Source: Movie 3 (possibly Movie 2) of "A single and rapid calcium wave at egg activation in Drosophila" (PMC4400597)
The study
The authors use calcium indicators to ask what happens to intracellular calcium in Drosophila eggs at activation, which in this animal does not need fertilisation. Mature (stage 14) oocytes are dissected from the ovary and activated outside the body with a hypotonic buffer.

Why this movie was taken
It is one of several recordings of the response to standard activation buffer. A single mature oocyte expresses UAS-myrGCaMP5 in the germ line, a calcium sensor targeted to the inner face of the plasma membrane (grey, brighter when calcium rises). Dorsal appendages and yolk granules can autofluoresce; in the paper's matching figure the dorsal appendages are on the left, and this view appears to be oriented the same way. One panel, confocal maximum projection: 38 µm deep with each stack taking 20 s if Movie 3, or 32 µm and 12 s if Movie 2. No clock or scale bar is visible in the frames supplied.

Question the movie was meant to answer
Does calcium signal in the oocyte change after activation buffer is added, and if so where and how over time?

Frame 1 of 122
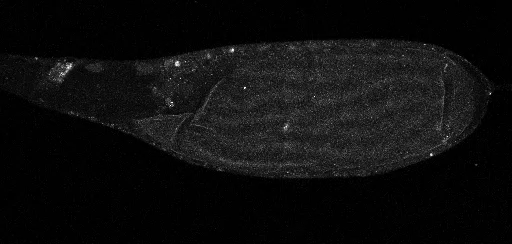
This is a single mature *Drosophila* oocyte, enclosed in its vitelline envelope and chorion, with the dorsal appendages and remnants of the egg chamber tapering off its anterior end. From other work, such an oocyte is arrested in metaphase of meiosis I, relatively dehydrated, with its maternal mRNAs largely held dormant. Ovulation normally releases this arrest: mechanical pressure and fluid uptake in the oviduct swell the egg, and a calcium rise helps trigger completion of meiosis, translation of stored mRNAs and hardening of the coverings, without sperm. Hypotonic buffer imitates the osmotic part, so the experiment asks whether swelling is followed by a calcium rise, where it starts and how far it spreads. Because myrGCaMP5 sits on the inner face of the plasma membrane, it reports calcium in the cortex.

For now the oocyte appears to be at rest. The sensor is dim and nearly even from anterior to posterior, with neither pole raised, consistent with low cortical calcium. Fine lines crossing near both ends are probably folds in the oocyte surface or its coverings, as expected before it swells. The brighter specks and anterior patch may be autofluorescence. Whether buffer has already arrived cannot be told from this frame.

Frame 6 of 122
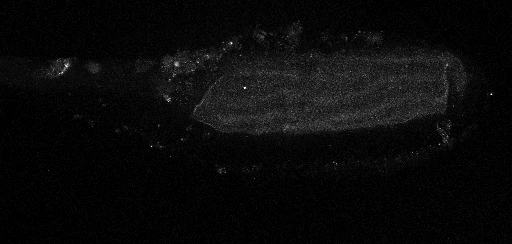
The oocyte has probably just met the activation buffer, and its first visible response is mechanical, with no clear calcium rise yet. It stayed unchanged for the first three frames. Then, within three more (about 36 s), much of one flank and the anterior wedge dropped out of view, while the creases near both ends held position and now bound the visible cortex. Real shrinkage this large is unlikely in hypotonic medium. More likely, displacement of the mounting medium released an egg pressed against the coverslip, so its sides curved out of the shallow imaged depth, leaving scattered material from the coverings near the old outline. The loss of signal there therefore does not mean calcium fell.

In the cortex still in view, myrGCaMP5 remains low and nearly even, with no raised pole or advancing front. The thin brighter edge probably reflects membrane seen edge-on. Swelling cannot be judged yet.

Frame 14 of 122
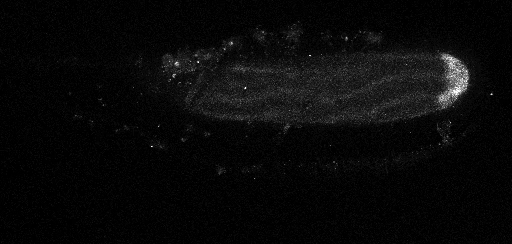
The oocyte has started its calcium response at the posterior pole. Cortical myrGCaMP5 is still near baseline there in frame 11; at frame 12 one side of the pole roughly doubles in brightness, and by frame 13 the rise spans the whole pole as a crescent, which broadens toward the anterior by frame 14. The pole was already in view while dim, so this is a real calcium rise. The rest of the cortex stays low behind a sharp boundary, which suggests a locally started, regenerative wave.

Before this, the posterior crease opened and the pole rounded out by about frame 8, while the anterior crease softened. That supports the fold reading and suggests water uptake was stretching the surface. The rise follows the first mechanical change by about 1.6 minutes.

Stretch probably opens mechanosensitive channels at the pole, admitting external calcium; in other work on these eggs, Trpm supplies the influx and IP3 receptors support propagation (PMC7252351). Neither is tested here. Why the posterior responds first is unclear.

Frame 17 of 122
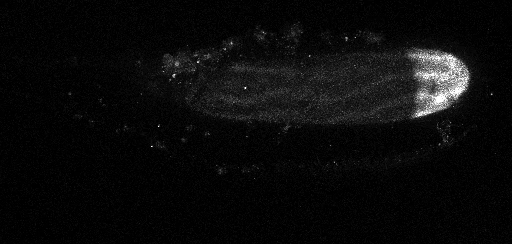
The oocyte is now passing its calcium rise forward through the cortex as a wave. From the posterior pole, raised myrGCaMP5 has spread to cover roughly the posterior fifth of the visible egg, advancing by similar steps each frame. For an egg about half a millimetre long, that is on the order of 1 µm/s. The boundary stays sharp, and the cortex behind it grows brighter rather than fading, whereas calcium simply diffusing from the pole should slow and blur. This strengthens the case for regeneration at the front, probably by calcium-induced release through IP3 receptors, although progressive channel opening along the membrane could look similar.

The pole has not recovered, so influx or release there still outpaces calcium removal. Ahead of the front, the cortex remains near baseline, with no second origin. The bright lengthwise streaks partly continue faint ridges seen ahead of the front, so they probably reflect folded membrane more than calcium channelled along tracks. The flanks lead slightly, though edge-on membrane may exaggerate this.

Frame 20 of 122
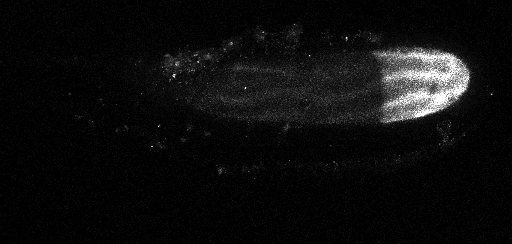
The oocyte is carrying the calcium wave forward at a steady pace, and raised cortical myrGCaMP5 now covers about the posterior third of the visible egg. The front advances by nearly equal steps in each frame, roughly 15 µm if the full outline seen before the egg lifted away is half a millimetre long, or about 1.2-1.3 µm/s. It stays sharp and almost straight across the egg, so each strip of cortex probably triggers the next at full strength, as a regenerative wave would.

Cortex already crossed remains high: the pole shows no recovery about 96 s after its first rise, although near-saturated signal could hide small changes. Calcium clearance therefore still lags behind influx or release. The streaks lengthen as the front arrives, one along an oblique ridge already faintly visible ahead of it, which strengthens the membrane-fold reading. The anterior cortex stays low, and the posterior outline has hardly moved, so continued propagation needs no obvious further swelling there.

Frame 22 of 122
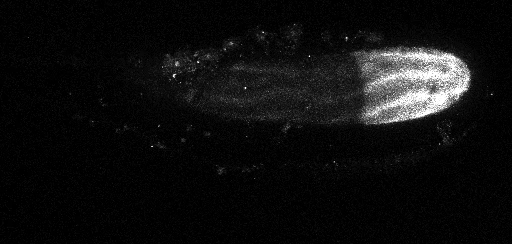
The oocyte keeps driving the calcium wave forward through its cortex, and raised myrGCaMP5 now covers about two-fifths of the visible egg. The front moves in two similar steps of roughly 14 µm, again assuming a half-millimetre egg, so it has not clearly slowed as it leaves the tapered posterior for the wider mid-body. Wave speed therefore seems to depend on local triggering at the front rather than on distance from the pole, as expected if calcium is regenerated along the way.

One flank stays slightly ahead, but the lead scarcely grows, so the cortex advances as one coordinated front. Freshly recruited cortex between the folds is dimmer than cortex nearer the pole and takes about a minute to approach full brightness, suggesting that calcium, or the sensor's response to it, keeps building after the front passes. The pole shows no recovery. A small dark patch there stays put and probably marks a fixed surface feature or sensor-poor membrane. The anterior cortex remains near baseline.

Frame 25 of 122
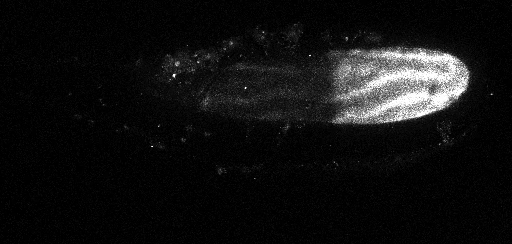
The oocyte has carried the calcium wave to about its middle, and raised cortical myrGCaMP5 now covers about half of the visible egg. The front takes three similar steps of about 14 µm, assuming a half-millimetre egg, or roughly 1.2 µm/s, essentially the pace it had near the pole, so propagation is not fading. It remains abrupt, with a slight lag between two folds that may reflect surface shape.

Cortex newly crossed at frame 22, especially along the folds, is brighter by frame 25, supporting continued calcium build-up or sensor response after the front passes. The pole shows no recovery after about 2.6 minutes, so each region enters a lasting high-calcium state, unlike a brief spike. In other work, calcium activates calcineurin, which promotes completion of meiosis; a sustained rise could favour that, though this is untested here. In frame 25 a faint patch also brightens at one corner of the anterior end, nearly doubling in a single frame far ahead of the wave. It may be a second calcium origin, but one frame cannot settle that.

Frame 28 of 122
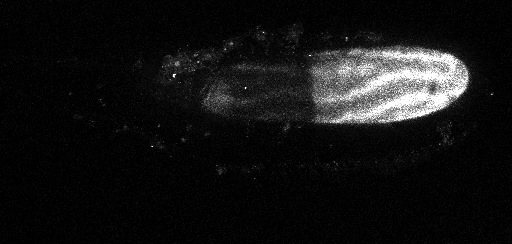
The oocyte is now running a second calcium rise at its anterior end while the posterior wave continues. Beside the anterior crease, the small patch of cortical myrGCaMP5 first seen at frame 25 brightens through frame 27 and spreads posteriorly by frame 28, so this origin began about 2.6 minutes after the posterior one. The cortex between it and the main front stays low, so the visible wave has not reached it; a wave running ahead on the unseen side is possible but less likely. The narrow strip beyond the crease had faded from view shortly before, while the crease itself still borders the patch, so an opening like that at the posterior pole is not seen here. Local stretch could still open channels, but that is a guess. The patch is still much dimmer than the posterior cortex.

The posterior wave now covers nearly three-fifths of the visible egg. Its steps have shortened to about 11 µm (0.9 µm/s), making slowing likely as it enters the mid-body, yet its front remains sharp and the cortex behind shows no recovery.

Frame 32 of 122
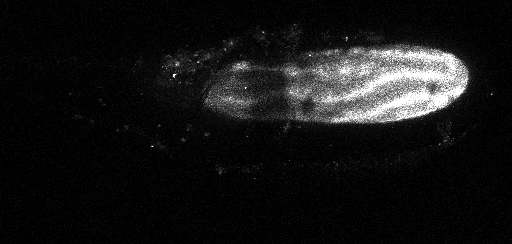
The oocyte now has two calcium waves converging. The posterior wave covers nearly 70% of the visible egg, while raised myrGCaMP5 from the anterior end spreads backward over about a sixth, more than halving the low-calcium cortex between them. The anterior outline hardly changes as this edge advances, so membrane moving into view becomes a weaker explanation and a second origin a stronger one. The anterior rise stays dimmer although its resting signal was much like the posterior's, so weaker influx or release is likelier than less sensor in view.

The posterior front advances about 10 µm per frame (0.8 µm/s), roughly two-thirds of its speed in the posterior half. It slowed on entering the mid-body and has held that pace, and the cortex it now reaches brightens less than the posterior did, so triggering there is probably weaker. Its edge has become ragged: it lags beside a small spot in frame 30, then surrounds it by frame 31, leaving it dark. Calcium evidently reaches the cortex ahead by going around, as local cell-surface relay would allow. The spot itself may be a surface dimple, sensor-poor membrane or a patch unable to respond. Cortex already crossed shows no clear recovery.

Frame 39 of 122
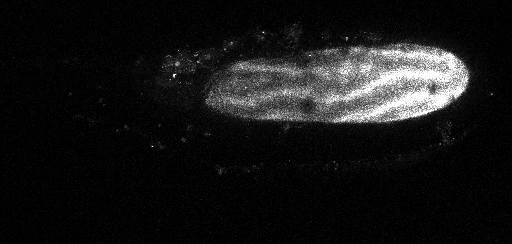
The oocyte's two calcium waves have met, leaving almost the whole visible cortex in a high-calcium state. The gap between them nearly vanishes by frame 33, and a last patch near one flank fills by about frame 35, 4-5 minutes after the posterior rise began. This final gap, about 55 µm on the half-millimetre scale, filled almost completely within one 12 s frame, whereas the two fronts at their recent speeds would have needed about three. The anterior wave may have sped up, the cortex between them may have been primed by stretch or calcium arriving from both sides, or a wave may have come round from the unseen side.

No wave continues past the meeting zone, as expected when both sides are already raised. From frames 35 to 39, myrGCaMP5 stays high without clear decay, so calcium entry or release still roughly balances removal. The rise is uneven: the anterior and mid-body sit at only about three times their resting signal, the posterior at six or more. The small mid-body spot stays dark although surrounded by high-calcium cortex, favouring a dimple or sensor-poor membrane over late recruitment.

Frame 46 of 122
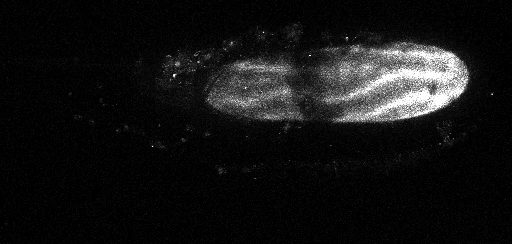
The oocyte is beginning to lose its high-calcium state in the mid-body, close to where the two waves met, while both ends largely keep theirs. Cortical myrGCaMP5 dims there from about frame 40, most strongly around the small dark spot by frames 43-44. It then returns to its full earlier level at frame 45, and collapses almost to rest by frame 46 in a band across the egg, about a tenth of its visible length. The outline barely moves, so a real calcium fall is likelier than the surface sinking out of view.

This late-recruited cortex falls first, so recovery does not simply follow time since activation. Mid-body influx or release is probably weaker, letting pumps remove calcium and the sensor dim within one or two frames. The brief, complete refill suggests this strip sits near a threshold and was retriggered by its high-calcium neighbours, so raised cortex can be triggered again. The first dips cover an area around the spot well beyond the spot itself, so this part of the cortex may be locally weak in calcium response. Whether this band starts a wider recovery is not yet clear.

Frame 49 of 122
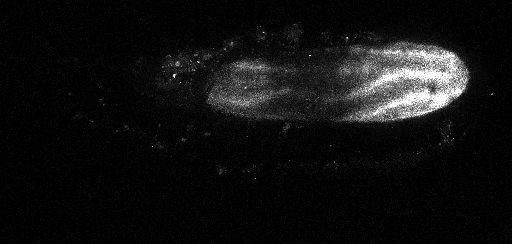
The oocyte's mid-body recovery is now spreading toward both ends, so the band seen at frame 46 was the start of a wider calcium fall. The low-calcium zone grows from about a tenth to over a quarter of the visible egg. On its posterior side, cortex that had begun to dim briefly recovers at frame 47, a smaller refill than that of frame 45, and then falls at frame 48, moving that edge by about 30 µm (on the half-millimetre scale). The anterior side retreats more gradually. Faint folds remain visible within the zone, so the membrane is still in view and has lost calcium signal rather than sunk away.

Recovery roughly reverses the order of activation. Probably calcium entry or release is weakest far from the poles, and pumps win there first; each strip that falls also stops supplying its neighbours, while the second refill shows that neighbours can still rescue a failing strip. The anterior domain blurs at its edge but dims only slightly within. The posterior pole remains far above rest but has lost about a sixth of its signal, so clearance has begun there too, about 7 minutes after onset. The complete mid-body loss beside it argues against uniform photobleaching.

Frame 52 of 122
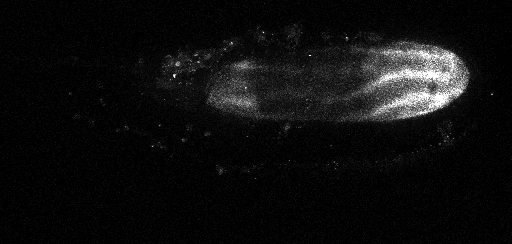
The oocyte keeps withdrawing its calcium rise toward both poles, and the low-calcium zone now spans roughly two-fifths of the visible egg, but the two sides recover differently. The anterior domain, blurred at frame 49, gains an abrupt edge at frame 50 that steps back about 10 µm per frame (half-millimetre scale), close to the pace of the slower part of the earlier advance. Such an edge suggests cortex switching between high and low states, with each strip that falls withdrawing support from the next. Cortex just inside it stays clearly raised, with only a mild decline.

The posterior domain instead retreats along a graded margin, perhaps because influx tapers away from the pole and pumps gain gradually. Its near-saturated area shrinks and the pole itself continues to fade, to roughly 70% of its peak. Because cortex well behind the margin is fading as well, entry or release is probably declining across the whole posterior domain, although modest bleaching could contribute. The outline holds, so membrane movement explains little.

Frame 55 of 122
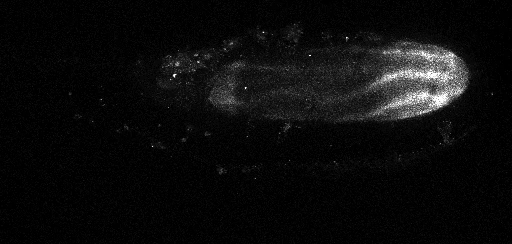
The oocyte keeps clearing cortical calcium from its middle outward, leaving low-calcium cortex over roughly half of the visible egg. The anterior domain shrinks toward its pole by about 30 µm over three frames (half-millimetre scale), near its earlier pace. Its remaining cortex now also dims and its edge softens by frame 55. Calcium entry or release is therefore probably failing across the whole anterior domain, not only at its boundary, so the switch-like recovery seen at frame 52 is giving way to a more general decline.

The posterior domain retreats less, but it dims between its folds, and the polar rim is clearly weaker than at frame 52, now little over half its peak about 8.6 minutes after onset. The pole is therefore in steady decline, although bleaching may add to it. The folds stay brightest, probably because they stack more sensor-bearing membrane into the projection. The outline is steady, and faint mid-body folds remain visible, so calcium removal explains the dimming better than movement. No strip refills.

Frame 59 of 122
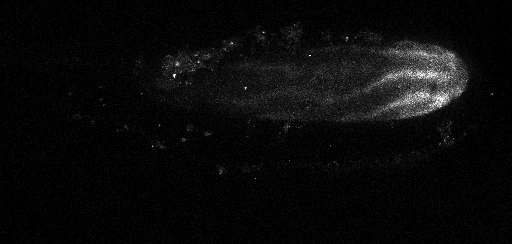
The oocyte has now ended its anterior calcium response, leaving the posterior domain as the only clearly raised cortex. The anterior cap narrows toward its pole at frame 56, survives only as a small patch on one flank at frame 57 and is essentially gone by frame 58, about 6.6 minutes after that rise began. The cap both shrinks and fades, so boundary retreat continued alongside the general decline inferred at frame 55. Once so little active cortex remained, influx or release there probably could no longer match removal by pumps. The nearby autofluorescent specks persist, so focus has not shifted overall, but the anterior end finishes below its own resting signal, so some membrane there has probably also curved out of the imaged depth.

The posterior domain recovers differently: its forward margin creeps back while the polar rim, flank and cortex between folds gradually dim. Calcium entry or release is probably winding down throughout this region, although bleaching may contribute. Its slower recovery, still unfinished about 9.4 minutes after onset, suggests stronger or longer-lasting influx at the posterior pole. The mid-body stays low, without retriggering.

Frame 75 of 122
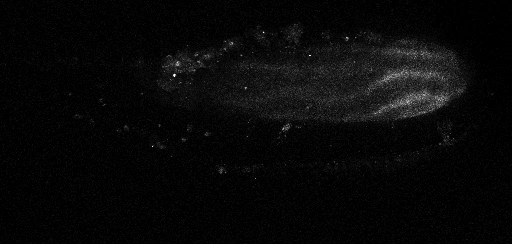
The oocyte is winding down its last calcium domain, the posterior one, by gradual fading in place and no longer by a clear retreat of its boundary. Over these 16 frames (about 3 minutes), myrGCaMP5 drops most noticeably by frame 62, then falls more slowly. The polar rim and the cortex between folds dim towards mid-body levels, leaving mainly the folds visible. A slowing decline suggests that influx or release is closing down across the domain while pumps bring calcium towards rest. The mid-body and autofluorescent specks change little, so bleaching or general focus drift is unlikely to explain most of the loss.

The polar tip, where the response began, now looks weaker than the folds just anterior to it. Its outline has become softer and slightly angular, so some rim may have curved out of the imaged depth. The folds probably hold more membrane, so their brightness need not mean more calcium than between them, but they are still about twice as bright as they were at rest. No region retriggers, so by about 12.6 minutes after onset the oocyte is well into recovery from one long calcium transient, with the posterior not yet back to rest.

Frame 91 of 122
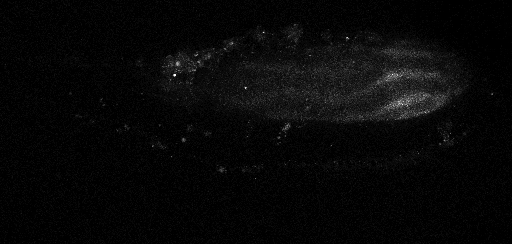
The oocyte is slowly finishing its calcium response, with no new wave or retriggering over these 16 frames (about 3 minutes). Posterior myrGCaMP5 still declines, unevenly: one central fold loses about a quarter of its signal and the other about a tenth, while the fold near one flank becomes faint. The folds keep their positions. The rate has clearly flattened since frame 62, as expected when pumps have removed most of the excess calcium and only a small influx or leak remains. The mid-body and specks hardly change, so bleaching or a general depth change does not account for the posterior loss.

The central folds remain about 1.7-2 times as bright as the same folds were before the wave reached them. Membrane already folded at rest cannot explain that; either some calcium stays raised there about 16 minutes after onset, or the folds have since deepened and stack more sensor. The tip has now fallen well below its own resting signal, so it has probably curved out of the imaged depth and no longer reports calcium reliably.

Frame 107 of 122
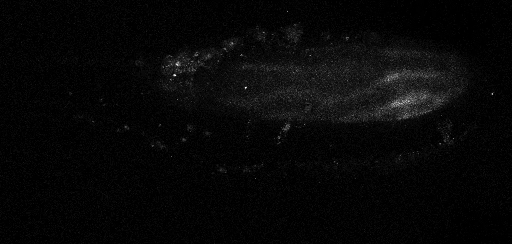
The oocyte has settled into a near-steady state, with no new wave or retriggering over these 16 frames (about 3 minutes). The two central posterior folds keep their shape and position; one loses a further tenth of its myrGCaMP5 signal early on, and the other barely changes. The mid-body also holds its low level, and the outline is stable, so there is no sign of further swelling or refolding of the main body.

Such a plateau, 16-19 minutes after onset, suggests that calcium entry and removal are now nearly balanced. The folds level off at about 1.5-2 times their own signal before the wave, whereas the cortex between them is close to its resting level. A lingering influx confined to the folds, or folds that have deepened and carry more sensor, would both give this pattern, so residual calcium is plausible but unproven. The cortex shows no oscillation at this sampling rate: the posterior gave one long rise and has not fired again, even though the oocyte presumably remains in activation buffer.

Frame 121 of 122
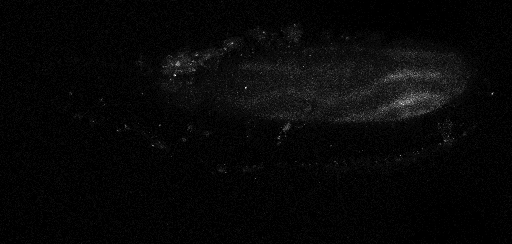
The oocyte stays close to its post-transient steady state, with no new wave or retriggering over these 14 frames (about 3 minutes). One of the two posterior folds, the cortex between them and the polar tip brighten slightly, by about 10-20%, while the other fold stays level and the mid-body does not rise. So small and uneven a change has no front. It may be surface settling back into the imaged depth, since the tip had earlier dropped out of it, or a slight local calcium increase. Calcium entry and removal otherwise appear balanced 19-22 minutes after onset. The folds still exceed their own resting signal by half or more, so either a steady posterior influx persists or the folds have deepened; a calcium-insensitive membrane marker would separate these.

Overall, this egg gave one long cortical rise, started at the posterior pole, joined by a weaker anterior rise, and cleared from the mid-body outward, with the posterior last. Such a single transient could act as a one-time switch for activation, but the movie shows neither meiotic completion nor translation, so that link rests on other work.

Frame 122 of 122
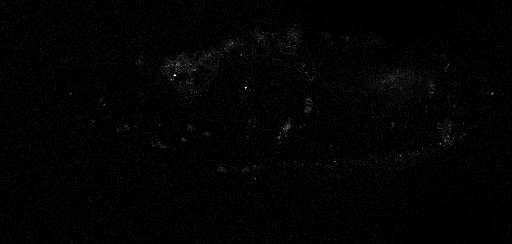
The oocyte probably has not changed its calcium state here. Its cortex nearly vanishes in a single frame (12 s) after a long plateau, with mid-body, flanks and both posterior folds lost together, whereas real clearance took minutes and spread from the mid-body. Specks on the coverings stay in place, so the egg has not drifted sideways. Most likely the last stack was cut short and projects only the slices nearest the coverings. The blurred posterior patch that remains is then probably cortex lying closest to those slices. An abrupt sinking of the egg or membrane rupture is possible but less likely, since no spilling sensor is seen.

Covering fragments hidden by the sensor signal now show, one directly over the small dark mid-body spot and another over the dark patch near the posterior pole. Shading or indentation by these fragments probably explains both dark spots, so neither need be a place where the cortex failed to respond. The single long transient remains the supported conclusion.

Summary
A mature *Drosophila* oocyte waits in meiotic arrest until swelling at ovulation, imitated here by hypotonic buffer, triggers a calcium rise. In other work, influx through Trpm and release through IP3 receptors drive it (PMC7252351). An added anterior wave and recovery from the centre match the recording with 12 s stacks. Times below count from onset at frame 12 (2.2 min into the movie).

Cortical myrGCaMP5 was low until the posterior pole rounded out and then lit up. A sharp-edged wave advanced at about 1.2 µm/s, slowing to about 0.8 µm/s in the mid-body, assuming a half-millimetre egg, so calcium was probably regenerated locally. A weaker anterior rise appeared at 2.6 min, and the two met at 4-5 min, leaving nearly all visible cortex high: about six times the resting signal in the posterior, about three elsewhere. The mid-body wavered from 5.6 min, collapsed at 6.8 min, and the low zone spread toward both ends, as pumps presumably overtook entry and release. The anterior rise ended by about 9 min, while the posterior faded to a dim plateau by about 16 min that lasted until frame 121 (22 min), its folds still above their own resting signal. The last frame's sudden loss is probably incomplete imaging.

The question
Yes, the calcium signal changes, and the movie shows clearly where and how in the visible cortex of this egg. It is low in frames 1-11, rises at the posterior pole at frame 12, and travels forward as a wave through frame 32. An anterior rise joins it from frame 25, and nearly all visible cortex is high by frames 33-39. The signal clears from the mid-body after frame 45, with the posterior last (frames 46-91).

The link to buffer addition is only partly answered: its arrival is unmarked, though the egg lifts away abruptly from frame 4, 1.6 min before onset; there is no isotonic control, and this is one egg. The sensor does not report deep cytoplasm, the far side is not imaged, and the calcium source is untested.

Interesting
1. The posterior crease opened shortly before calcium rose at that pole, so membrane unfolding might set where the wave starts by opening stretch-sensitive channels. The evidence is thin: the anterior crease still bordered the second origin, and another egg of this study began at its posterior pole with no obvious crease there. I am fairly confident of two visible origins, not of the cause. Imaging a membrane marker with calcium, indenting other regions locally, and blocking Trpm would test it.

2. The mid-body slowed the wave, rose less and recovered first, with brief refills at frames 45 and 47. Its cortex may have weaker influx or release and depend on its high-calcium neighbours. The order is clear here but not general, since two other eggs of the study cleared from a pole first; the mechanism is a guess. A calcium-insensitive reference, uncaging calcium or IP3 in the mid-body, and chelating external calcium during the high phase would help.

3. The last gap, about 55 µm, closed within one frame (32-33), faster than the earlier fronts predict. Cortex between approaching waves may be primed by calcium from both sides or by stretch, or a wave may have arrived from the unseen side; a lateral origin is visible in another egg. Confidence is low given the sampling. Faster imaging of both sides, comparing eggs with one and two waves, would test it.

